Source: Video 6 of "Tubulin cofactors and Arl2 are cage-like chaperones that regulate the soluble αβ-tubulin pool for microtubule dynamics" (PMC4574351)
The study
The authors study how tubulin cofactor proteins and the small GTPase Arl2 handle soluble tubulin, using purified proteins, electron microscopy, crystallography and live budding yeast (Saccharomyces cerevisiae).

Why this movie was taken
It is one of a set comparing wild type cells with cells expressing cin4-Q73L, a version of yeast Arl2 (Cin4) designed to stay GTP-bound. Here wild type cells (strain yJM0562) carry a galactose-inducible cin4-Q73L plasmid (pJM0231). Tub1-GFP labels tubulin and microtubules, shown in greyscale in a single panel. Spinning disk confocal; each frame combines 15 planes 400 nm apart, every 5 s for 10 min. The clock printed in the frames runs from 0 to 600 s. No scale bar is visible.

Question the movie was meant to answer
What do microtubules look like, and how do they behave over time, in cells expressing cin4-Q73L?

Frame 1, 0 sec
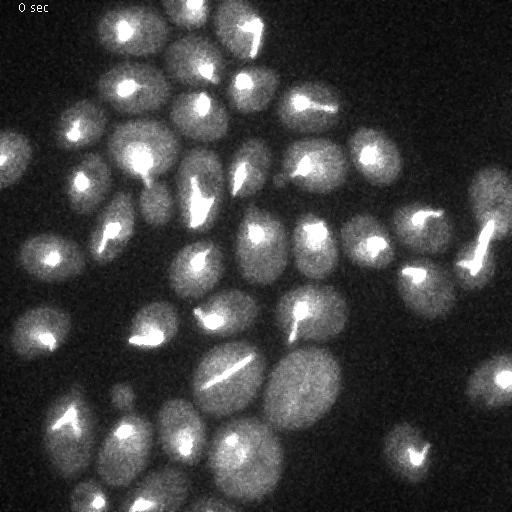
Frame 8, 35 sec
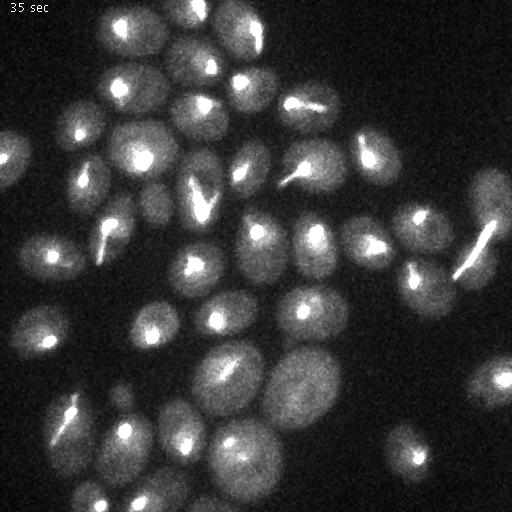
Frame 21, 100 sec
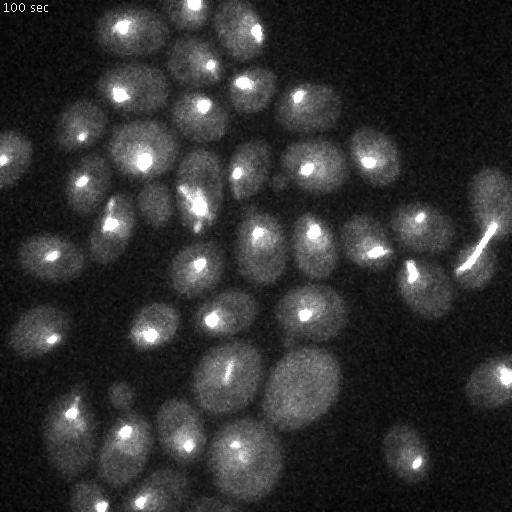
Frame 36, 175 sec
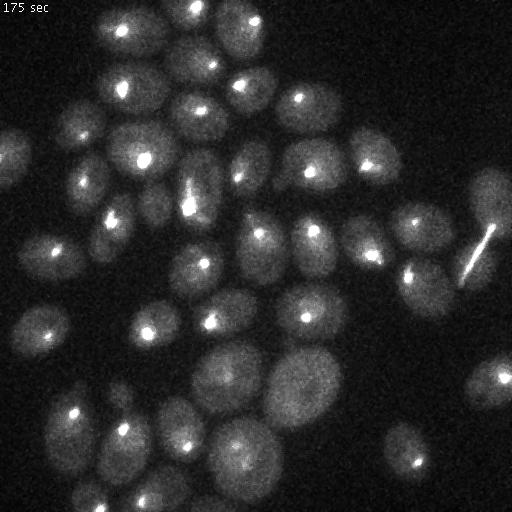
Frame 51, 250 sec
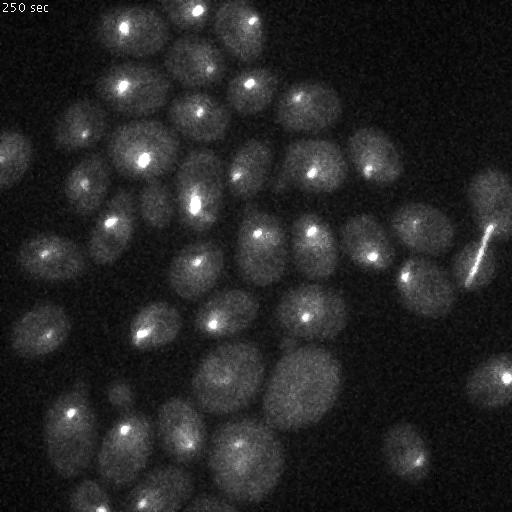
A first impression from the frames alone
A long bar shrinks from both ends, leaves no poles, then reappears at another angle. Seen: the bar shortens by 30-35 s, becomes a faint patch at 50-85 s, is a short line at a steeper angle by 100-120 s, and is a faint spot by 135 s, with no bright focus at either end at any stage. Established: anaphase spindle breakdown normally leaves a pole focus at each end. Inference: this may be a microtubule bundle free of poles that loses subunits at both ends and briefly regrows or rotates. Microtubules not anchored at spindle pole bodies would be unusual in budding yeast.

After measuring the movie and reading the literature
Microtubule bar shrinks, regrows once, then fades
In one large yeast cell a long bar of microtubules shrinks within about 50 seconds to a bright spot beside the nucleus, regrows briefly at a new angle and then fades almost to background; without a pole marker the movie cannot show whether the bar was attached to a spindle pole.

First, what cannot be settled. Whether this bar was attached to a spindle pole needs a pole marker, separate z planes and unclipped exposure, and none is in the file. The one test of a fixed anchor I could run went against my first choice: the apparently stable end lies inside the polymer in only 12 of 30 frames. A point within the bar does so in 27 of 30. That suits a pole in the middle of the bar, and equally a free bundle shrinking towards its middle.

What is seen, in one cell, is clear. A bar about 53 pixels long shrinks to 10-13 pixels in 75 s, grows back to 20-22 pixels at a steeper angle, and fades by 150 s. The first reader's account needs two corrections. The bar never dissolved at 50-85 s: a compact spot or rod at about 3 times cytoplasm sits beside a nucleus-sized haze that is present from the start. And missing poles cannot be read in the early frames, because the bar is clipped white along its length.

Both ends move inward, but unequally. From 15 to 35 s the upper-right end moves 18.5 pixels against 9.3; from 30 to 60 s it moves 1.3 against 18.5; then from 55 to 85 s it moves again, 18.2. The first two intervals fit two sets of microtubules shrinking in turn towards one place; the last weakens that. I put microtubules tied to one pole at about half, a collapsing spindle at about a fifth, and a free bundle a little below that. Two of three neighbours examined also shortened early while keeping a focus.

The late loss is the more unusual part. Peak over cytoplasm falls from 3.1 to 2.1 in 15 s and does not recover. The late median is 2.05, against 3.22 in a dim large neighbour and at least 3.30 in 29 of 29 others; only a cell that never showed polymer is lower. Abruptness alone is ordinary: similar drops occur in 1 of 33 regions in Video 5 and 6 of 30 in Video 7. Sustained loss after a strong focus was found in 0 of 33, 0 of 36 and 0 of 30. A dim residue remains, so short pole-attached microtubules are not excluded.

The cause is untested. The paper reports fewer astral microtubules with longer cin4-Q73L expression (Fig 8H), but also slower disassembly at 90 min, which this fast shrinkage does not resemble. Light damage or an unhealthy large cell would also do. I rate it an extreme single case of known microtubule loss.

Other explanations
(a) Spindle that springs back and collapses, ~22%. For: the 90-120 s rod is nucleus-sized and weakly two-lobed. Against: at 0 s the haze is compact, to one side, and overshot by the bar; no bud seen.
(b) Pole-free bundle (first reader), ~18%. For: both ends move in, the persistent point is inside the bar, no lasting bright pole. Against: unequal, sequential shrinkage and regrowth from a compact spot; early pole brightness unreadable.
(c) Tilt in depth as the whole story, ~5%; it may contribute at 55-90 s. Stack spans ~5.6 um by the caption. For: the spot is compact and bright between two longer phases. Against: does not explain the final loss. Untestable without planes.
(d) Bleaching, focus, drift or splice, ~5%. Against: frame differences change smoothly; ratio to own cytoplasm; other cells keep foci. Bleaching does lower all foci slowly, and light damage is not excluded because there is no unexposed control.

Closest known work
Nearest: PMC4574351, the source (opened): same movie and population microtubule loss; left over is one cell's shrink-swing-fade sequence.
PMC10963028 (opened): quiescent-cell nuclear bundle, attached to the pole body and shortening from plus ends. Same: long bar by the nucleus that shortens. Differs: starvation-built and stable; here log-phase cells, regrowth within seconds, and a bar that overshoots the haze.
PMC3983083 (opened): astral microtubules pivot about the pole body. Same: changing angle. Differs: no total loss.
PMC6451007 (opened): nuclear tubulin in plant and animal cells; bears on the haze only.
Searches for released microtubules, nuclear bundles and cofactor or tubulin defects gave nothing closer by title; the rest were not opened.

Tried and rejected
My earlier claim that the upper-right end is a fixed anchor is withdrawn: 12 of 30 frames and an 18.2 px move at 55-85 s. My claim that suddenness alone makes the late loss special is withdrawn: an equal or larger drop occurs in other movies; only its depth and persistence stand out. Automated segmentation of the main movie merged cells and was replaced by hand-placed centres. Brightest-pixel position was rejected as an anchor test because of clipping. End-tracking in three neighbours was confused by nuclear signal and serves only as a length and focus control.

